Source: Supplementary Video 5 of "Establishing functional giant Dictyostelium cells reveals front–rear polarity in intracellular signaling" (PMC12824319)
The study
The authors enlarge Dictyostelium discoideum amoebae by partly blocking cytokinesis (blebbistatin plus shaking culture), giving multinucleated giant cells, and film signalling inside single living cells after starvation.

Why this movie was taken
It belongs to a set (Videos 4-7) following cAMP in a giant cell exposed to spontaneous cAMP signals, with no needle stimulation described. The cell expresses Flamindo2-RFP: Flamindo2 dims when cAMP rises, while the red protein ignores cAMP, so the RFP/Flamindo2 ratio rises with cAMP and corrects for probe amount and cell shape. Left: false-coloured probe signal, apparently this ratio; no colour key is shown, so which colours mean high cAMP is unsure. Right: cell outlines accumulated over time, purple for the first and red at the end. The small dark red mark near the cell middle is not explained. Spinning-disk confocal; clock 0 to 500 s, 101 frames, so about 5 s apart. Scale bar 20 µm.

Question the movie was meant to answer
Does cAMP change within the cell over time, where do any rises and falls begin, and how do these places relate to the cell's movement?

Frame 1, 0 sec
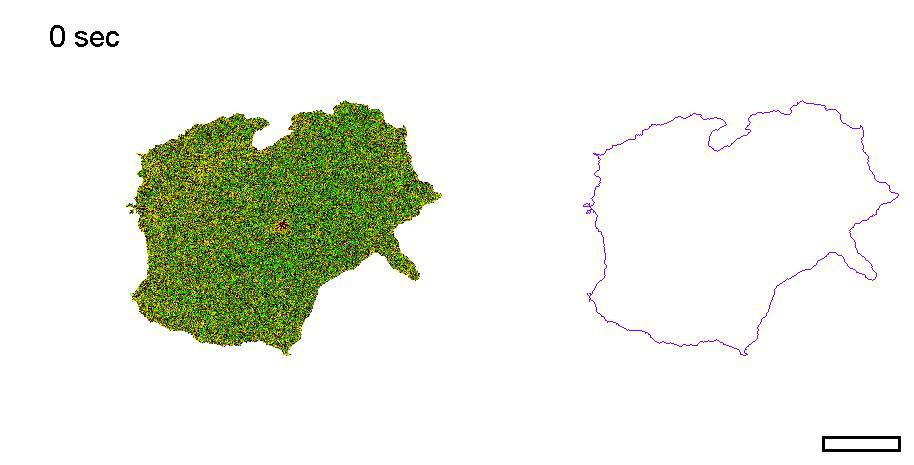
This is a starved Dictyostelium amoeba that kept growing and dividing its nuclei while cytokinesis was partly blocked, so many nuclei should share one cytoplasm. It spans roughly 80 µm, against 10-15 µm for an ordinary cell. In normal starved amoebae, extracellular cAMP binds the receptor cAR1, whose G protein signals through Ras, PI3K and TORC2 to activate the adenylyl cyclase ACA. The new cAMP is partly secreted, relaying the signal to neighbours. The phosphodiesterase RegA degrades cAMP inside, and receptor adaptation shuts synthesis down, so cAMP comes in pulses minutes apart. The same receptors also direct actin assembly, coupling relay to chemotaxis.

In a small cell cAMP can diffuse across within seconds or less, hiding where it is made. Here the path is long enough that local synthesis or breakdown might show as a gradient or wave in the RFP/Flamindo2 ratio.

At the start cAMP looks nearly even: the ratio is grainy throughout, slightly higher on the flank away from the thin arm, with no sharp front. The cell is probably between pulses, but one frame cannot establish a baseline. Its ragged edge, deep notch and slender arm suggest several competing protrusions or retraction sites, and with only one outline, it has no measurable direction yet.

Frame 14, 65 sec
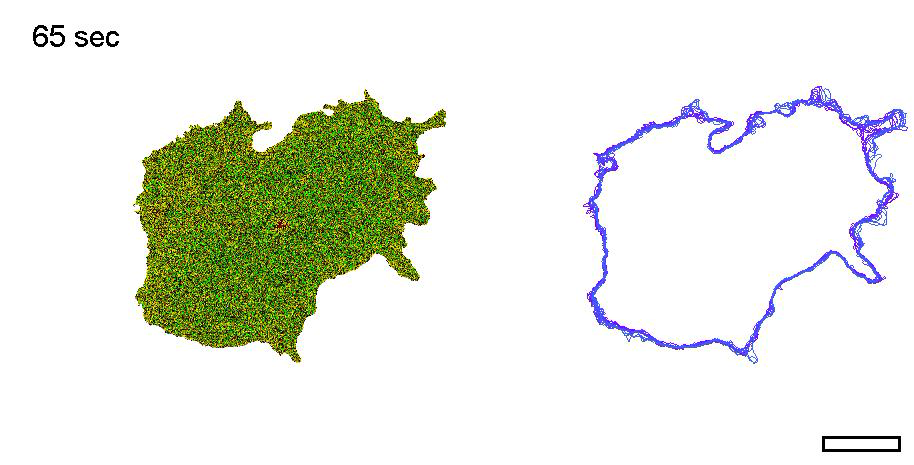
The cell is extending and remodelling protrusions at several sites without committing to a direction, and no clear cAMP pulse accompanies this. A thin projection appears within 10 s at the corner beyond the notch, reaching some 8-9 µm, and is reshaped but still there at 65 s. That is fast for an actin-driven pseudopod, so it may partly have entered the confocal plane. A spike then grows beside the notch, and the margin near the slender arm breaks into several lobes. The arm itself, the notch and the smooth concave edge hardly move, probably held by adhesions and cortical tension.

The outlines therefore stack up, with little net displacement. In ordinary Dictyostelium, Ras is excitable and fires spontaneously, driving random protrusion without any external cue (PMC10933043), which probably explains this activity.

The ratio rises only very slightly and broadly across the cell by 65 s, with no visible origin or front, and the flank away from the arm stays a little higher than the rest, as at the start. This standing difference is therefore not a travelling pulse; its cause is unclear.

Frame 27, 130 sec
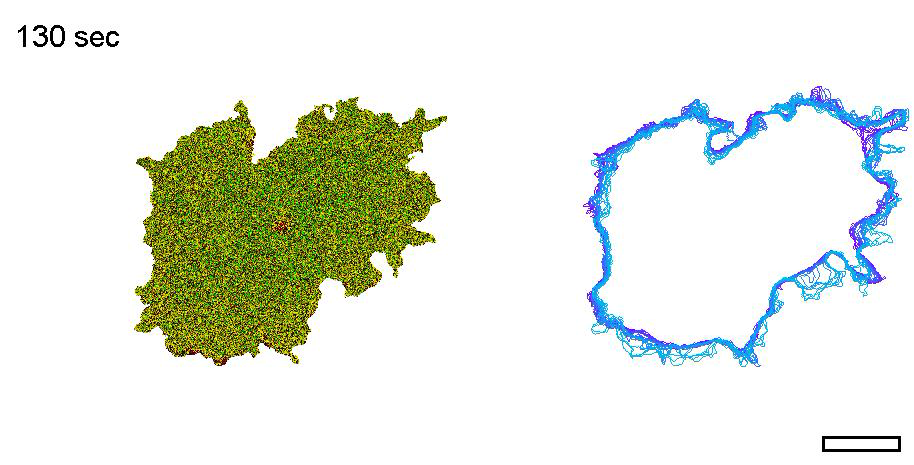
The cell becomes more protrusive around much of its edge, and its cAMP level is starting to change along the lower margin. The concave edge sprouts a bud at 85 s that grows into a lobe roughly 8 µm long, so whatever held that edge was only temporary. Small spikes on the smooth lower margin follow by 100 s and broaden into lobes by 130 s, while the side of the notch is reshaped and the slender arm shortens and breaks up. The area newly covered in 10 s about doubles compared with 60-80 s.

The ratio begins to climb along the lower margin at about 105-115 s and in the rest of the cell by 130 s. The flank away from the arm, which began slightly higher, and the notch change least, so the weak resting gradient fades and starts to turn toward the lower margin. This is still shallow and is most likely rising cAMP. The strongest specks sit on thin new lobes, where ratio noise is high.

Protrusion before the ratio shift would fit arriving extracellular cAMP: in ordinary cells cAR1 triggers a first F-actin response at about 12 s, whereas ACA activity peaks at about a minute (PMC3795335). Spontaneous actin activity could also explain the early bud.

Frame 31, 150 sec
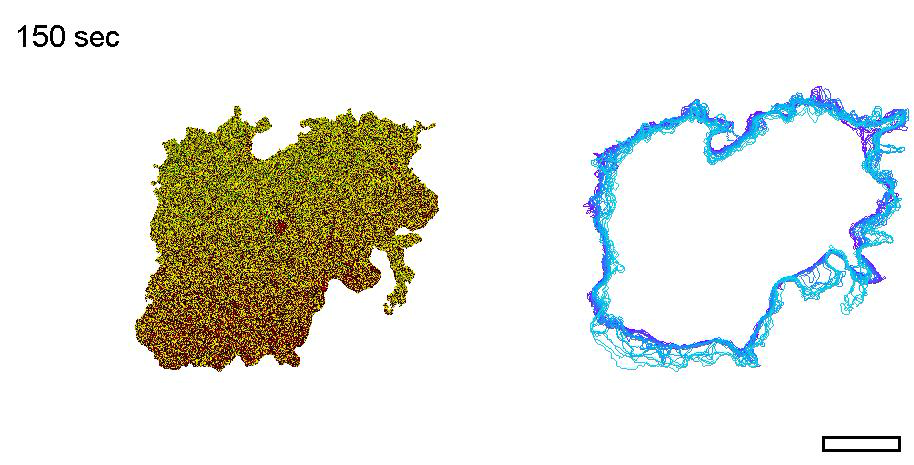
The cell now shows a clear, spatially organised cAMP change, most likely the rise of a pulse that starts along the lower margin. The ratio shifts near that margin by 135-140 s, deepens at 145 s, and reaches roughly the cell middle by 150 s, while the notched side lags. The concave-edge lobe and a broad lobe on the arm side also change early, so the origin is probably a stretch of periphery rather than a point.

If cAMP diffuses freely, it should blur such a gradient within about 10-20 s, so its steepening suggests continuing local ACA activity. Cytosolic cAMP can move far more slowly, at about 5-10 µm²/s in two mammalian cell types (PMC4726171), in which case a gradient would last longer by itself. An extracellular cAMP wave sweeping past from the lower side could also switch on ACA sequentially and give the same picture.

The lower corner protrudes about 5 µm while the flank's upper corner pulls in about 3 µm, so the cell's centre moves some 2 µm in 20 s toward the side where cAMP rises first. This is a real, if brief, polarity toward the leading cAMP side. Lobes formed there before the rise, which strengthens the idea that cAR1 triggered actin first; in aggregation streams, too, cell speed peaks about 2.5 minutes before internal cAMP (PMC6478855).

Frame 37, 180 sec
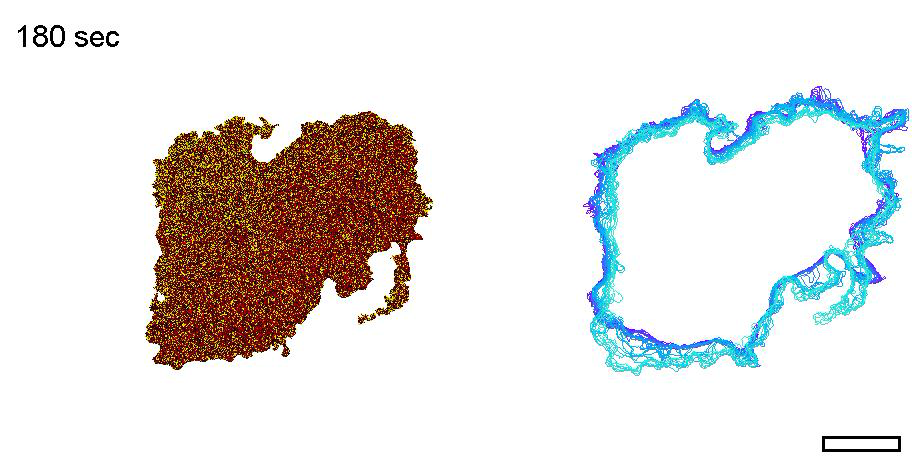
The cAMP pulse now fills most of the giant cell, but unevenly. The shift deepens from the lower margin past the middle by 160 s, while the arm side catches up and draws level. The gradient turns steadily, from pointing at the lower margin toward the arm side, leaving the corner between the notch and the flank away from the arm as the laggard; that corner is still less changed at 180 s. Either a second stretch of periphery on the arm side has joined in, or a broad front is sweeping obliquely toward that far corner. Nothing spreads from the small central mark.

A given ratio level takes about 20-25 s to cross the cell, roughly 2.5 µm/s, with the far corner trailing most. That is close to the speed of relay waves, for example about 200 µm/min in slugs (PMC6478855), so an external wave passing over the cell fits well. Regional differences in ACA activation or RegA breakdown, or slowed internal diffusion, could give a similar delay.

Meanwhile much of the margin pulls in, including about 3 µm on both sides of the lower corner, and the thin projection beyond the notch retracts, so the brief advance toward the early cAMP side stops. Myosin-driven contraction, as in the "cringe" of ordinary cells, might contribute.

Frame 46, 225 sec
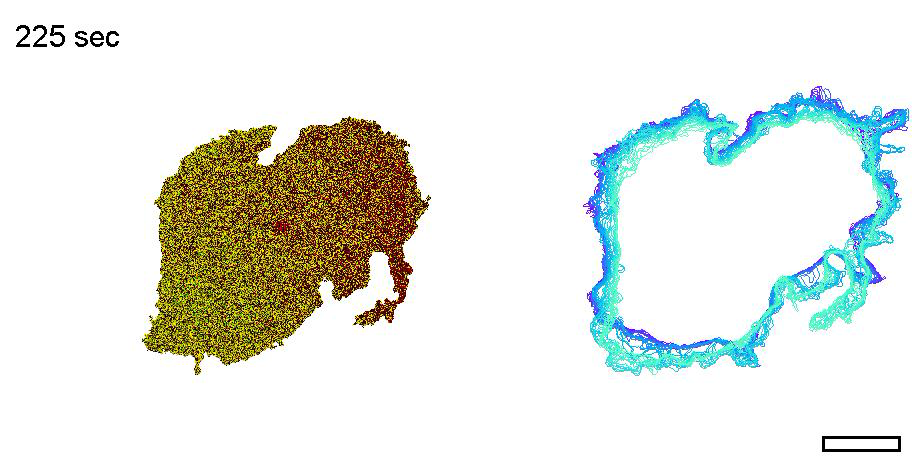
The cell reaches its most extreme ratio at about 195-200 s, most likely peak cAMP, and then reverses rapidly from one side. Even at the peak it is not uniform: the corner between the notch and the flank away from the arm remains lower. cAMP then falls first at the lower corner and along the flank away from the arm. A slight change there at 210 s is strong by 220 s and deepens past the middle by 225 s, while the arm side lags, leaving a steep lengthwise gradient. Synthesis therefore probably stops, or RegA degradation dominates, there first. The region that recovers first includes the lower corner that rose early, but not the whole lower margin, so the fall does not simply retrace the rise.

In the companion clips of this set the same kind of excursion also lasts about 100 s and is separated by minutes of the other state, as expected for a brief cAMP pulse on a low baseline; this makes the opposite sign unlikely. The central mark rises and falls with the pulse but stays offset from its surroundings, so it is probably a small structure with little probe and not the origin.

The corner between notch and flank retracts about 4 µm before the reversal and about 2 µm more during it, and the margins smooth out, consistent with cortical contraction; the lower corner stays extended.

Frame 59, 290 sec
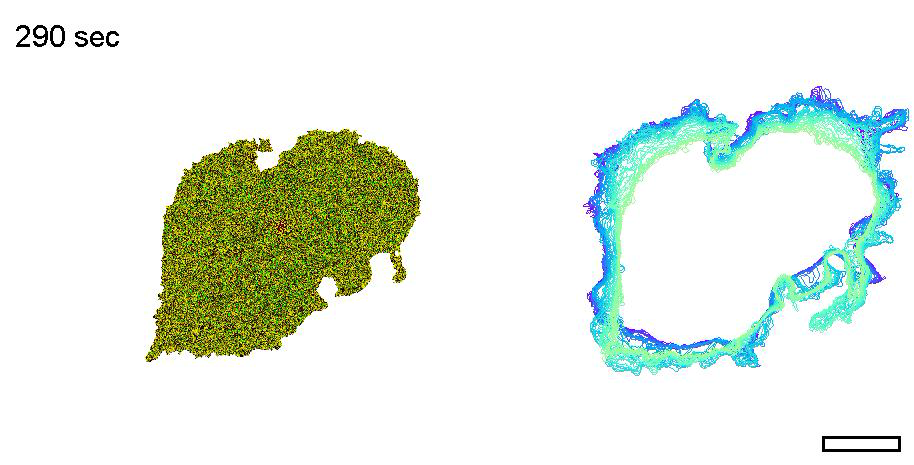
The cell completes the reversal and settles into an almost uniform ratio, most likely its return to low cAMP after a pulse. The fall crosses from the flank away from the arm to the arm-side margin within 15-20 s at any given level, about 4-5 µm/s, faster than the rise, and the body has largely recovered by about 245 s. The arm changes last, at 260-270 s. Its narrow neck probably slows cAMP exchange with the cell body, though later local adaptation of ACA could also explain the lag. The ratio then flattens, drifting slightly further down to 290 s, and stops short of its starting level. cAMP may stay slightly raised, but bleaching of Flamindo2 relative to RFP would leave the same offset.

The cell does not advance as the signal clears. The arm loses its hooked end between 235 and 240 s and keeps shortening, while the notched side and arm-side flank pull inward about 3 µm and become smoother. The area in the confocal plane shrinks by about 12% between 225 and 290 s, and little new edge is extended. The lower corner narrows to a point, probably held by adhesion. General cortical contraction fits, with protrusion subdued.

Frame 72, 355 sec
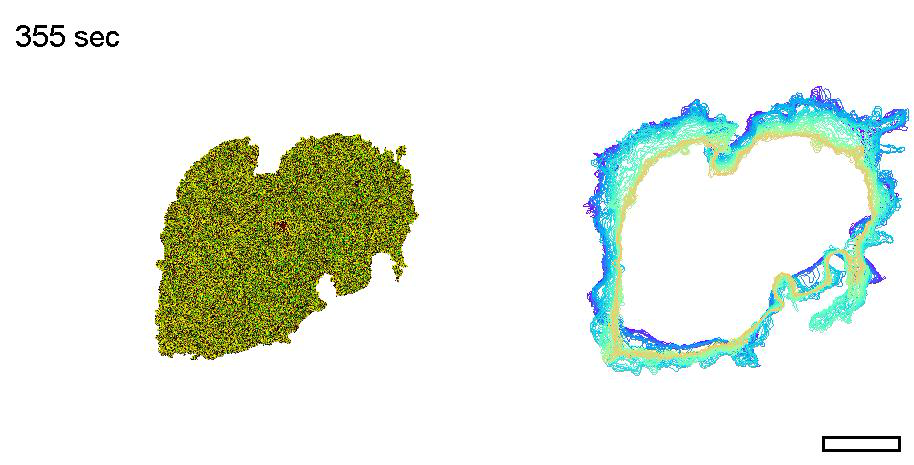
The cell stays in a quiet cAMP state, with a nearly uniform ratio and no new front. A very faint difference, higher toward the flank away from the arm, has returned in the same direction as before the pulse, so it is probably a standing feature and not a new signal. The state has now lasted about 90 s, whereas the opposite extreme near 200 s was brief. This fits low cAMP between pulses, with ACA still adapted and RegA keeping cAMP down.

The lower corner's pointed tail holds until 315 s, then withdraws 4-5 µm within 10 s. That abruptness suggests an adhesion letting go under myosin tension. The overhang beside the notch is also lost by 335 s, leaving the notch wider, and the lobe on its arm side draws in about 2-3 µm. Meanwhile the corner beyond the notch grows a slender projection of about 3 µm, and the arm thins. Small protrusions are therefore restarting without a visible cAMP change, as before the pulse, and the overall contraction has almost stopped: the cell loses only 2-3% of its area here, mostly before 325 s. The central mark persists in place.

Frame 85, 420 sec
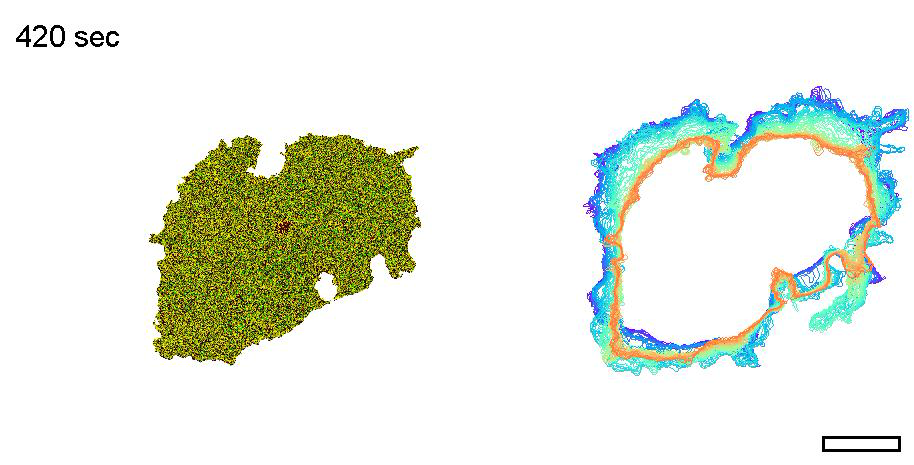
The cell shifts from overall contraction to renewed protrusion, while cAMP still shows no clear pulse. The outline is fairly smooth at first and the last thread of the arm is withdrawn by 365 s. From about 400 s the margin turns ragged again: a small spike grows on the flank away from the arm, the lower margin pushes out about 3 µm, the arm-side corner pushes out 2-3 µm where the arm had been, and a hook forms again beside the notch. The projection beyond the notch shrinks away by 390 s, then reappears about 5 µm long by 420 s, so this site has been re-used. By 420 s the two lips of the concave edge come within about a micrometre of each other around a gap, without a visible seal.

The ratio stays nearly uniform, with at most a faint shift on the flank side by 420 s. Cortical excitability has probably recovered from the contraction. Protrusion also preceded the earlier ratio change, so another pulse could follow, but spontaneous actin activity explains this equally well.

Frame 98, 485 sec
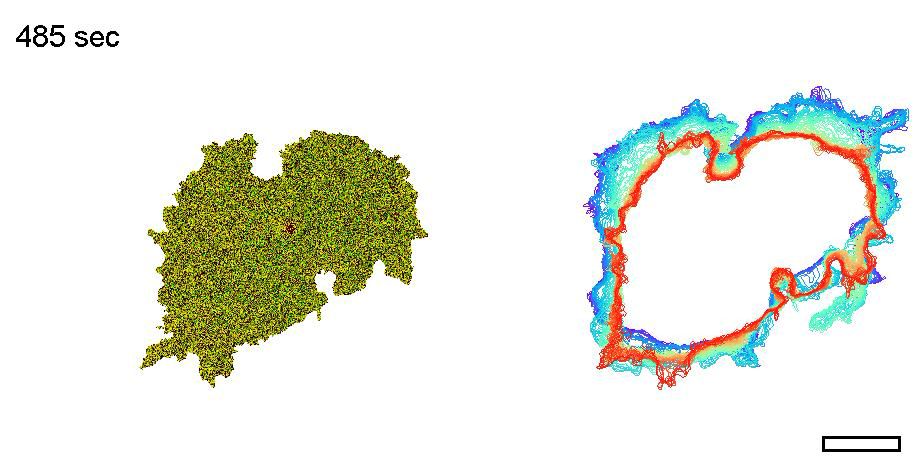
The cell moves into a strongly protrusive phase, concentrated at the lower corner, still without a clear cAMP pulse. A thin spike appears on the lower margin by 450 s, widens at its base and becomes a lobe about 6 µm long by 485 s, while the corner itself sends out a similar projection. A spike near the notch, seen at 465 s, is absorbed into a shoulder, and the flank away from the arm turns jagged. Spikes that fill in at the base suggest filopodia followed by Arp2/3-driven spreading. The projection beyond the notch is gone by 430 s.

The lips of the concave edge part at 430 s, nearly meet again at 435-440 s, and then reopen, so they had not fused.

The ratio creeps up from about 460 s, slightly more along the lower margin than elsewhere, but still too little to call a pulse. This activity comes roughly 6 minutes after the earlier lobes, close to the relay interval of about 6 minutes in aggregating cells (PMC10865387), so a new external cAMP wave may be arriving; spontaneous actin excitability remains possible.

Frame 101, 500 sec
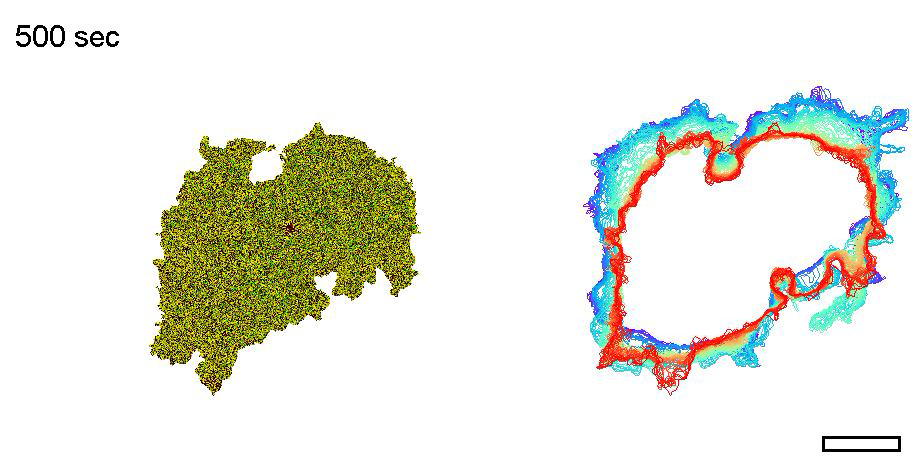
The cell ends the movie strongly protrusive, and a second cAMP pulse is probably just beginning. At the shoulder beside the notch, two spikes at 490 s give way to an overhang, which by 500 s reaches about 6 µm across the notch and nearly closes it. The lower-margin lobe advances another 2 µm, while the neighbouring corner projection shortens by about 4 µm and the spike on the flank away from the arm disappears. Protrusions are therefore probably still competing, perhaps for actin and membrane.

The ratio has crept up since about 460 s, most along the lower margin and its lobe, the same side that led the first pulse. Here alone this would be too small to trust, and specks on the thin lobe tip are noisy. But a companion clip that overlaps this one and runs on shows the same cell entering a full pulse from this margin some 10-20 s later, peaking about 6 minutes after the first.

Overall, the movie shows one complete cycle of ratio change, starting and reversing at different stretches of periphery. The outlines show the notched side drawn in by roughly 7-11 µm while the lower side stays or protrudes. The cell's centre therefore ends about 6 µm nearer the side where cAMP rose first, by rear-like retraction more than by steady advance.

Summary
Starved Dictyostelium cells sense extracellular cAMP through cAR1, which drives actin assembly and activates ACA to make more cAMP. RegA and adaptation then end the pulse. In this roughly 80 µm multinucleated cell, the path is long enough for local differences in cAMP to show. From 0 to 65 s the ratio is nearly even, apart from a faint standing difference, while protrusions come and go. Lobes multiply from 85 s, and the ratio starts to climb along the lower margin, opposite the notch, at about 105-115 s. It rises strongly there at 140-150 s, crosses to the far corner in about 20-25 s while the arm side draws level, and peaks near 200 s. From 210 s it falls from the lower corner and the flank away from the arm, crossing the body at about 4-5 µm/s and reaching the arm last, at 260-270 s. This is most likely one cAMP pulse, about 65-70 s wide at half height. The cell contracts, mainly on its notched side, protrudes strongly again from about 400 s, and a second rise is probably just starting on the lower side at 500 s.

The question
The movie answers much of it. cAMP most likely rises and falls once, and unevenly. The rise leads at the margin opposite the notch (150 s) and reaches the corner between notch and flank last. The fall leads at the lower corner and the flank away from the arm, with the arm side lagging (225 s), so it does not retrace the rise. The sign has no colour key, but companion clips show the same brief excursion returning in this cell; the next one begins from the same margin and peaks about 6 minutes later. Movement is modestly related to the rise: lobes formed at that margin first, and the cell's centre moved about 3 µm toward it between 100 and 150 s and about 6 µm by the end, mostly because the notched side retracted. With no view of extracellular cAMP, the cause stays open.

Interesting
First, protrusion began at the concave edge and along the lower margin before the strong ratio shift, and lobes returned there before the next rise. An incoming cAMP wave could trigger actin before ACA. Confidence is moderate, because protrusions also form without a pulse. Imaging LifeAct or a Ras reporter together with Flamindo2, with and without ACA, would test it.

Second, the notched side, where cAMP rose late, drew in about 7-11 µm during and after the pulse while the opposite margin stayed or protruded, and the cell's area in the confocal plane fell by about a fifth from its maximum. The retraction is clear; its cause is not. Myosin contraction at a rear or uneven adhesion could explain it. Imaging myosin II and a substrate-contact marker over repeated pulses would show which.

Third, the rise moved at about 2.5 µm/s, close to relay waves (about 200 µm/min in slugs, PMC6478855), the fall moved faster and in another direction, and the narrow-necked arm recovered last. A sweeping external wave, regional ACA or RegA activity, slow internal diffusion or restricted exchange could explain this. Confidence in the delays is good, in their cause low. Uniform cAMP delivery by microfluidics, photoreleased intracellular cAMP and regA-null giants would separate these, with a cAMP-insensitive Flamindo2 control excluding pH effects.

